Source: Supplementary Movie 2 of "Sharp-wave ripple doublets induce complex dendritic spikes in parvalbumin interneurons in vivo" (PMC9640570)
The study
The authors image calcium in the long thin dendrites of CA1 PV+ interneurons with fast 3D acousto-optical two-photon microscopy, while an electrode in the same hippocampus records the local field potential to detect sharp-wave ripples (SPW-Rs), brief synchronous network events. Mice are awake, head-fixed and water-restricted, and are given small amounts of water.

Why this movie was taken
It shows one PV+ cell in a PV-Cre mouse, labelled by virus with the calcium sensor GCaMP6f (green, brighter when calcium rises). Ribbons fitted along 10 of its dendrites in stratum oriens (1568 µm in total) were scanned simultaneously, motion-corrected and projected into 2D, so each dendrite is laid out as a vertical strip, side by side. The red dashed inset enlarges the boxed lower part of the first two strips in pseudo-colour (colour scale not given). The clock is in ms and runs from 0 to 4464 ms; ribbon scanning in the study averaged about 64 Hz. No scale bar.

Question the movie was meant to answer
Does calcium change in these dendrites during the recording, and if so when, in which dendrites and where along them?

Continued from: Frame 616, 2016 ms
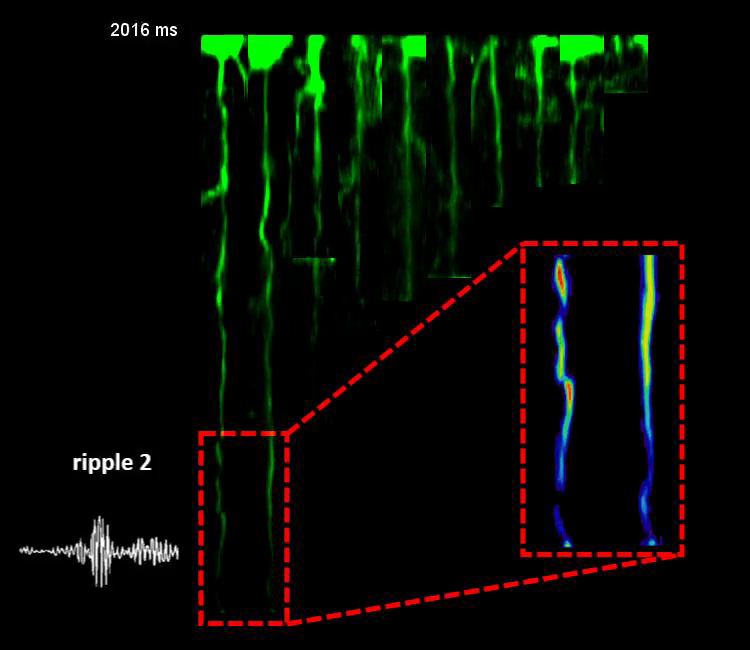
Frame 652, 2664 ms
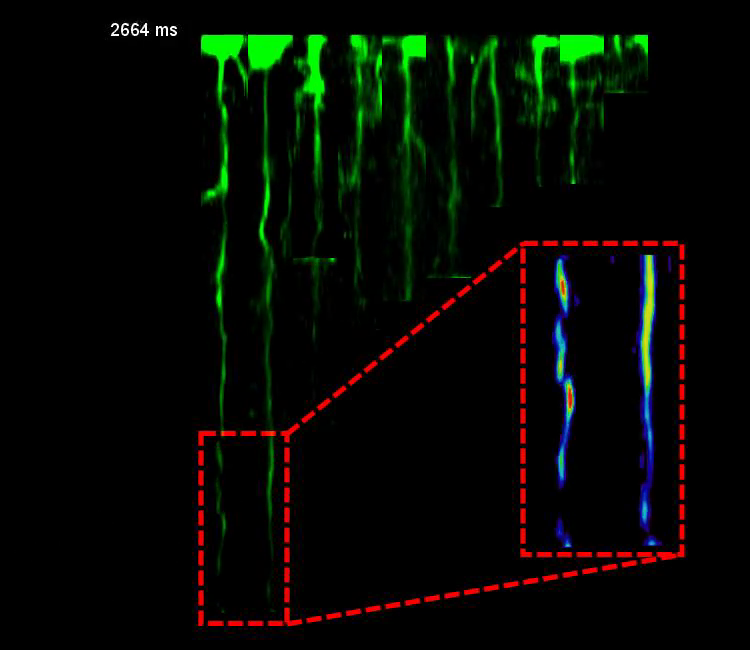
The first dendrite completes its ripple 2 transient for the third time. This is the same loop, so the count stays at two events. From the peak at 2232 to 2304 ms, when the three proximal patches nearly merge, the segment loses half of its rise by about 2430 ms and four fifths by about 2600 ms. A fall that starts fast and then slows is what a single decay gives, and one brief calcium entry followed by GCaMP6f decay, averaged over about 270 ms, would look much the same. The decline therefore does not resolve separate phases of clearance.

The second patch still holds a small core at 2448 and 2520 ms; by 2664 ms it has lost that core and the tip has broken up, while the first and third patches keep theirs. Slow release from calcium buffers or continuing weak local input could sustain those sites. Faint specks beside the dendrites at 2520 and 2664 ms suggest added noise or movement, so the residue is insecure. The second dendrite's distal end is slightly stronger as the first declines, again showing no shared transient.

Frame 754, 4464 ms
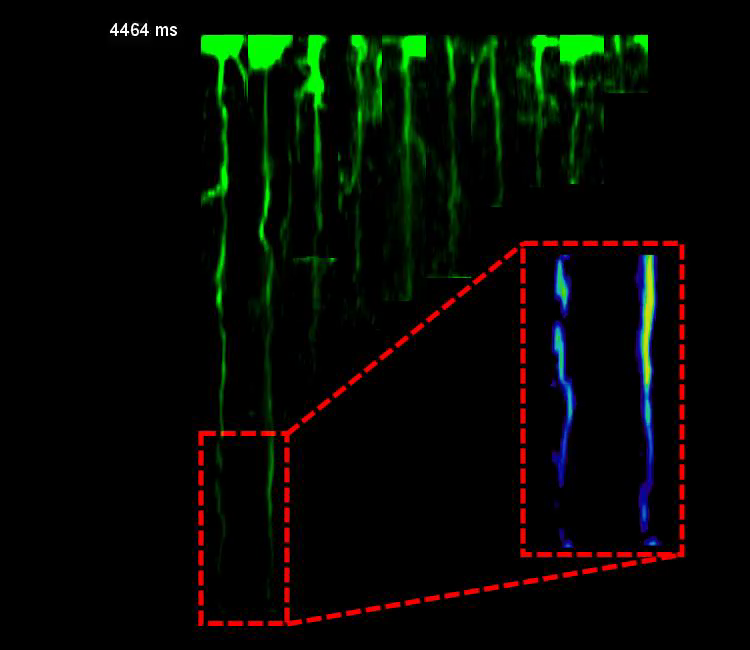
The first dendrite ends the recording with its distal calcium back at a low level after ripple 2; this is still the same loop, so the evidence rests on two ripples. Its last bright cores are uneven: the third patch holds one from about 2950 to 3024 ms, then the first does from about 3240 to 3384 ms. Each lasts about as long as the display's averaging window of 270 ms, so one brief local input or one noisy sample could produce either. Both bright cores are gone by 3564 ms, although the third patch keeps a weaker one, and at 4464 ms the three patches and the tip are all weak.

The outer half of the second dendrite brightens at about 3780 to 4100 ms without a marked ripple, then ends about a fifth to a quarter below its starting level, so slight drift or bleaching may deepen this final low. Across the recording, large transients in the first dendrite's distal segment occur only around marked ripples. That favours locally driven, ripple-associated calcium entry, probably from clustered pyramidal-cell input; whether a dendritic spike amplified it, or the soma fired, remains unresolved here.

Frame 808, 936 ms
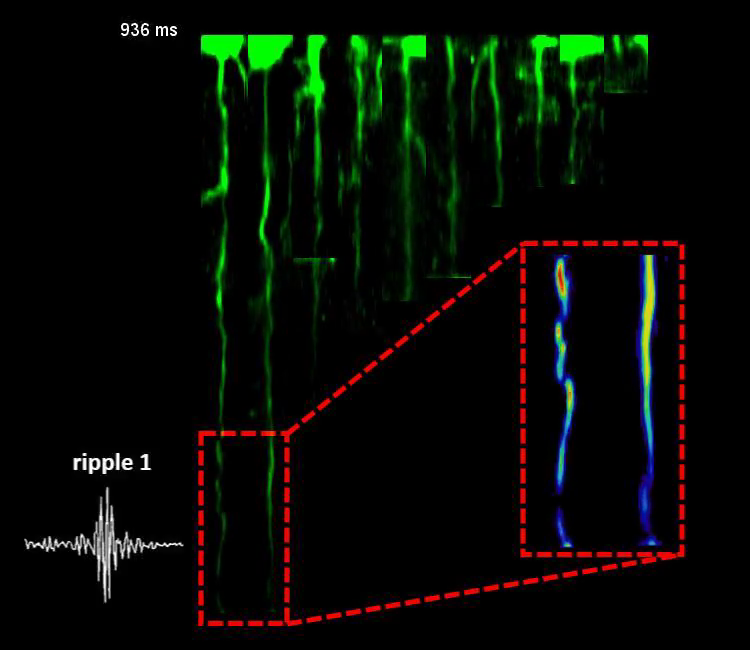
The first dendrite enters its ripple 1 response again, in a fourth showing of the same recording, so the evidence still rests on two ripples. Its brighter patches at 108 ms than at 4464 ms come from the clock restarting, not from new calcium entry.

The replay makes the onset less sharp than I described: the first and third patches already have small warm cores by 756 ms, and the first hints at one at 576 ms. Since the third patch also brightens and fades between 108 and 432 ms, much of this is within flicker, so pre-ripple input is possible but not shown. The step that stands out is at 936 ms, when the first patch reaches its strongest signal so far and the second joins, probably through clustered pyramidal-cell input. The second dendrite's tip dims from 756 ms, which argues against a shared brightness change.

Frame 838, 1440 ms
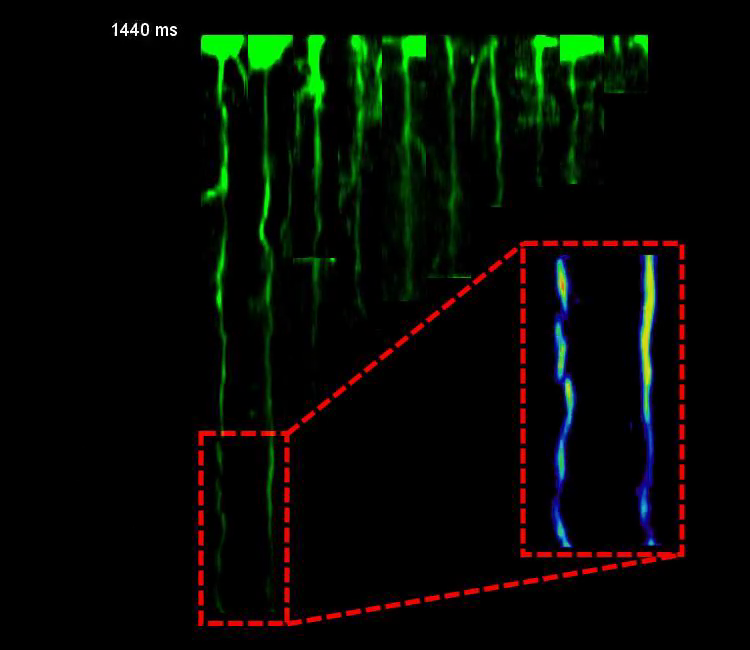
The first dendrite runs through its ripple 1 transient for a fourth time in the same looping recording, so there are still only two events. Calcium in its proximal patches is near its peak from 1008 to about 1190 ms, and all three are clearly lower by 1296 ms, consistent with entry stopping and GCaMP6f decaying.

The tip also deserves a check against its neighbour. The second dendrite's distal end recovers from a dim level at 936 to 1080 ms and is somewhat brighter by 1224 to 1296 ms, but it changes by only 10 to 20% and regains little more than its earlier level. The first dendrite's tip rises about fivefold and is still over three times its quiet level at 1440 ms. A small shared shift in focus or position at the far ends cannot account for that, so calcium entry in the tip is secure for ripple 1. Its slow fall, while the proximal patches have nearly recovered, points to longer or later entry there, perhaps from further pyramidal-cell input. The second dendrite again shows no transient of comparable size.

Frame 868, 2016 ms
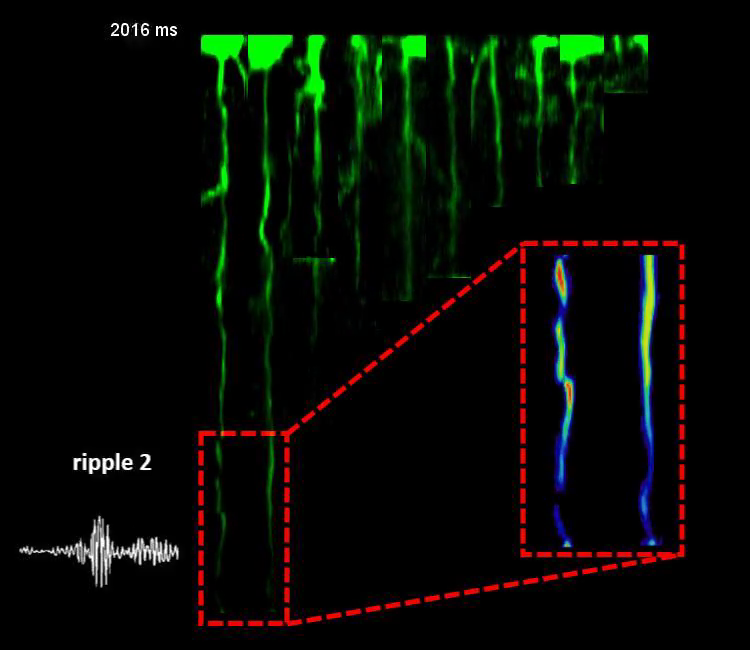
The first dendrite loses the last of its ripple 1 calcium and starts its ripple 2 response, in a fourth showing of the same recording, so there are still two events. The first and third patches keep small warm cores until about 1548 ms, then stay weaker through 1908 ms. By 2016 ms both have bright cores again and the second has risen too. The rise continues beyond this frame in earlier passes, so only its start falls here; averaging over about 270 ms means that even abrupt calcium entry, probably through synchronous pyramidal-cell input, would appear as such a ramp.

The terminal stretch falls from over three times its quiet level at 1440 ms to near that level by about 1870 ms. The second dendrite's tip dims by only about a tenth over the same period, so a shared shift cannot explain the fall and calcium clearance remains the better reading. At 2016 ms the tip is only beginning to rise, which reflects its late recovery rather than a clear proximal-first order. The second dendrite's enlarged segment does not brighten. The first dendrite's shaft is replaying earlier samples and cannot be used as a comparison.

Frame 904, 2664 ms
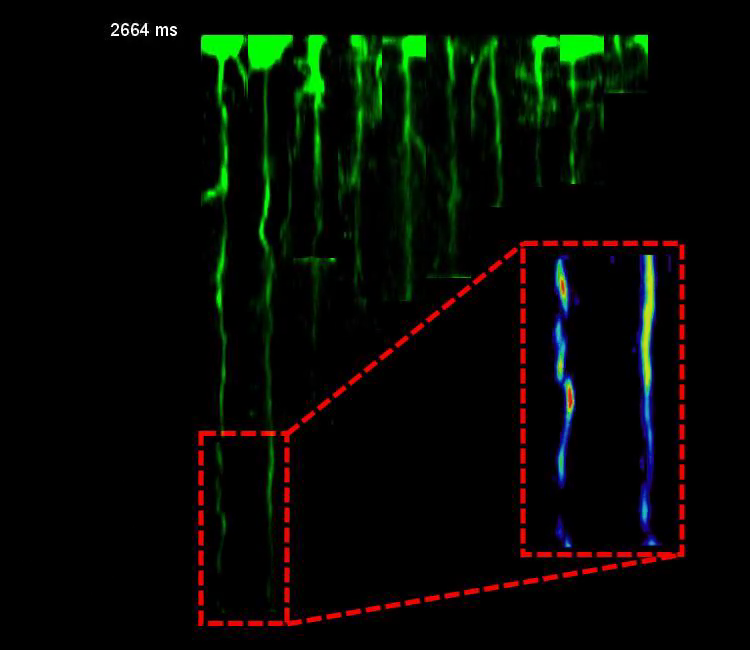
The first dendrite completes its ripple 2 transient in a fourth showing of the same recording, so there are still two events. Here the tips separate: the first dendrite's terminal stretch fills by 2088 ms, is strongest at 2160 to 2232 ms and breaks up by 2664 ms, while the second dendrite's tip stays dim through 2232 ms and is brightest at about 2450 to 2520 ms, by only 10 to 20%. A shared shift does not explain this, so calcium entry in the first dendrite's tip is secure.

The displayed field trace has a large oscillatory burst followed by a smaller one. In other work, ripples can come in such clusters, and a second volley of pyramidal-cell input could add to the response. The trace has no time scale, and the calcium signal, averaged over about 270 ms, shows one smooth rise that a single brief entry would also give, so two volleys cannot be told from one. A dendritic spike would fit too. The first dendrite's shaft and the fifth and sixth strips repeat earlier samples here, so the second dendrite is the main usable comparison for distal entry.

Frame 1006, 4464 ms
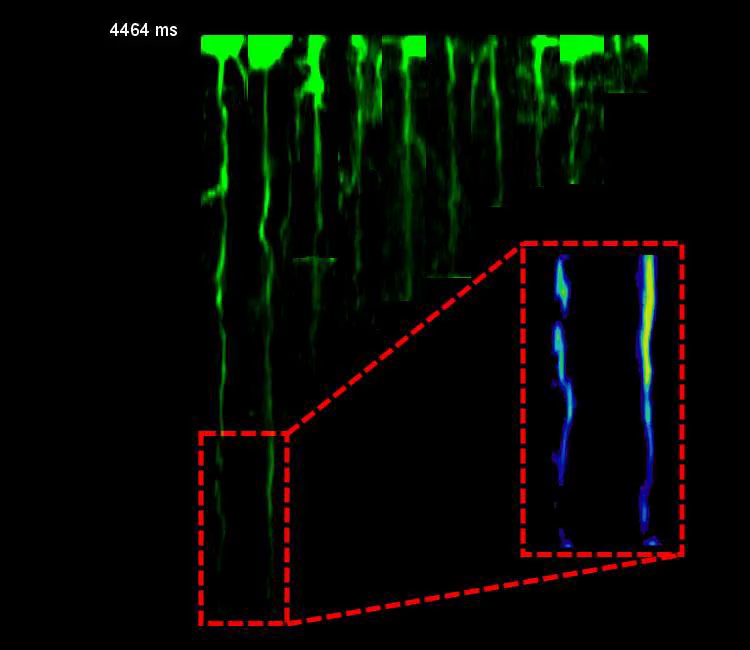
The first dendrite returns to its quiet state after ripple 2, in a fourth showing of the same recording, so there are still two events. Calcium in its distal segment does not fall smoothly: the first patch loses its core by about 2950 ms and brightens again from about 3170 to 3420 ms, by as much as it did at ripple 1, while the third patch weakens by 3240 ms and is slightly raised at 3456 to 3564 ms. The first patch stays moderately bright to 4176 ms.

The second dendrite brightens along its outer half from about 3780 to 4100 ms, by roughly 15 to 30%, and not only at its tip; its inner half and the other strips do not share this. It could be weak calcium entry in that branch without a marked ripple, or a small shift of the branch within its ribbon. It shows how large unprompted changes can be. The late changes in the first dendrite are of similar kind, so small local inputs remain possible but unproven. Without a marked ripple, the first dendrite's patches never rise together as they did before, probably because synchronous pyramidal-cell drive is missing. Slow calcium unbinding from parvalbumin could add a weak tail beneath this flicker.

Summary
A CA1 parvalbumin interneuron collects pyramidal-cell excitation on thin dendrites and, in other work, returns fast inhibition to those cells. GCaMP6f reports calcium entering its dendrites, with a lag and a slow decay. Here the distal segment of one dendrite held a patchy, flickering baseline from 0 to about 850 ms. Around ripple 1 it rose to about 1.8 times its quiet level near 1150 ms; the patches had largely fallen by about 1300 ms, but the tip recovered only by about 1870 ms. Around ripple 2 the whole segment rose together, half-way by about 2070 ms, peaked at about three times its quiet level at 2232 to 2304 ms, lost half of the rise by about 2430 ms, then declined unevenly to a low level at 4464 ms. The neighbouring dendrite showed no matching transient. Synchronous pyramidal-cell input probably drove this local entry. The movie shows one recording four times, so these are two events, not several.

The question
Partly answered. Calcium clearly changes in the distal segment of the first dendrite, twice, around marked ripples: modestly at about 900 to 1440 ms and strongly at about 2000 to 2600 ms. The second dendrite does not join at either ripple; its outer half brightens by only 15 to 30% at 3780 to 4100 ms, with no ripple marked. The authors' description calls the events dendritic spikes confined to this segment, but the calcium signal alone cannot separate spikes, synaptic entry and somatic firing. The confinement is less well shown than it looks. From 1296 ms onward the first dendrite's shaft, down to the top of the enlarged segment, displays the same 1296 ms of signal again and again, and the fifth and sixth strips repeat their openings from about 2232 and 2000 ms. The movie does not say why. Those parts cannot serve as controls for ripple 2, so spread toward the soma is untested there. The other strips vary within flicker, and their bright near-somatic ends are partly saturated. The display also averages over about 270 ms, so events before and after the mark cannot be ordered closely. Two events in one cell support a link to ripples without proving it.

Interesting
First, the two ripples recruit the segment differently. The tip gains about as much calcium signal in both, the second patch about one and a half times as much at ripple 2, and the first and third patches about four and five times as much. Different sets of active inputs are a plausible cause, but this is two events and confidence is low to moderate. Normalised ΔF/F over many ripples, unaveraged full-rate scanning and later synapse mapping would test this.

Second, at ripple 2 all parts of a segment perhaps 100 µm long reach half of their rise within about 30 ms. A regenerative dendritic event or simultaneous inputs along the branch would both fit. In slices, oriens dendrites of PV+ cells boost clustered inputs through NMDA receptors [PMC6839945], and L-type channels add to calcium signals in fast-spiking dendrites [PMC6297674]. The display's rise of about 180 ms needs no prolonged entry. Blocking NMDA receptors or voltage-gated calcium channels locally, and comparing response size with ripple power, could separate the causes.

Third, the distal segment ends below its starting level: patches with warm cores at 0 and 360 ms have lost them at 4464 ms. Reduced background input is possible, but the second dendrite's outer half also dims, by about a fifth to a quarter, so bleaching or drift is likelier. My confidence in a biological cause is low. A calcium-insensitive reference dye and longer recordings would test it.

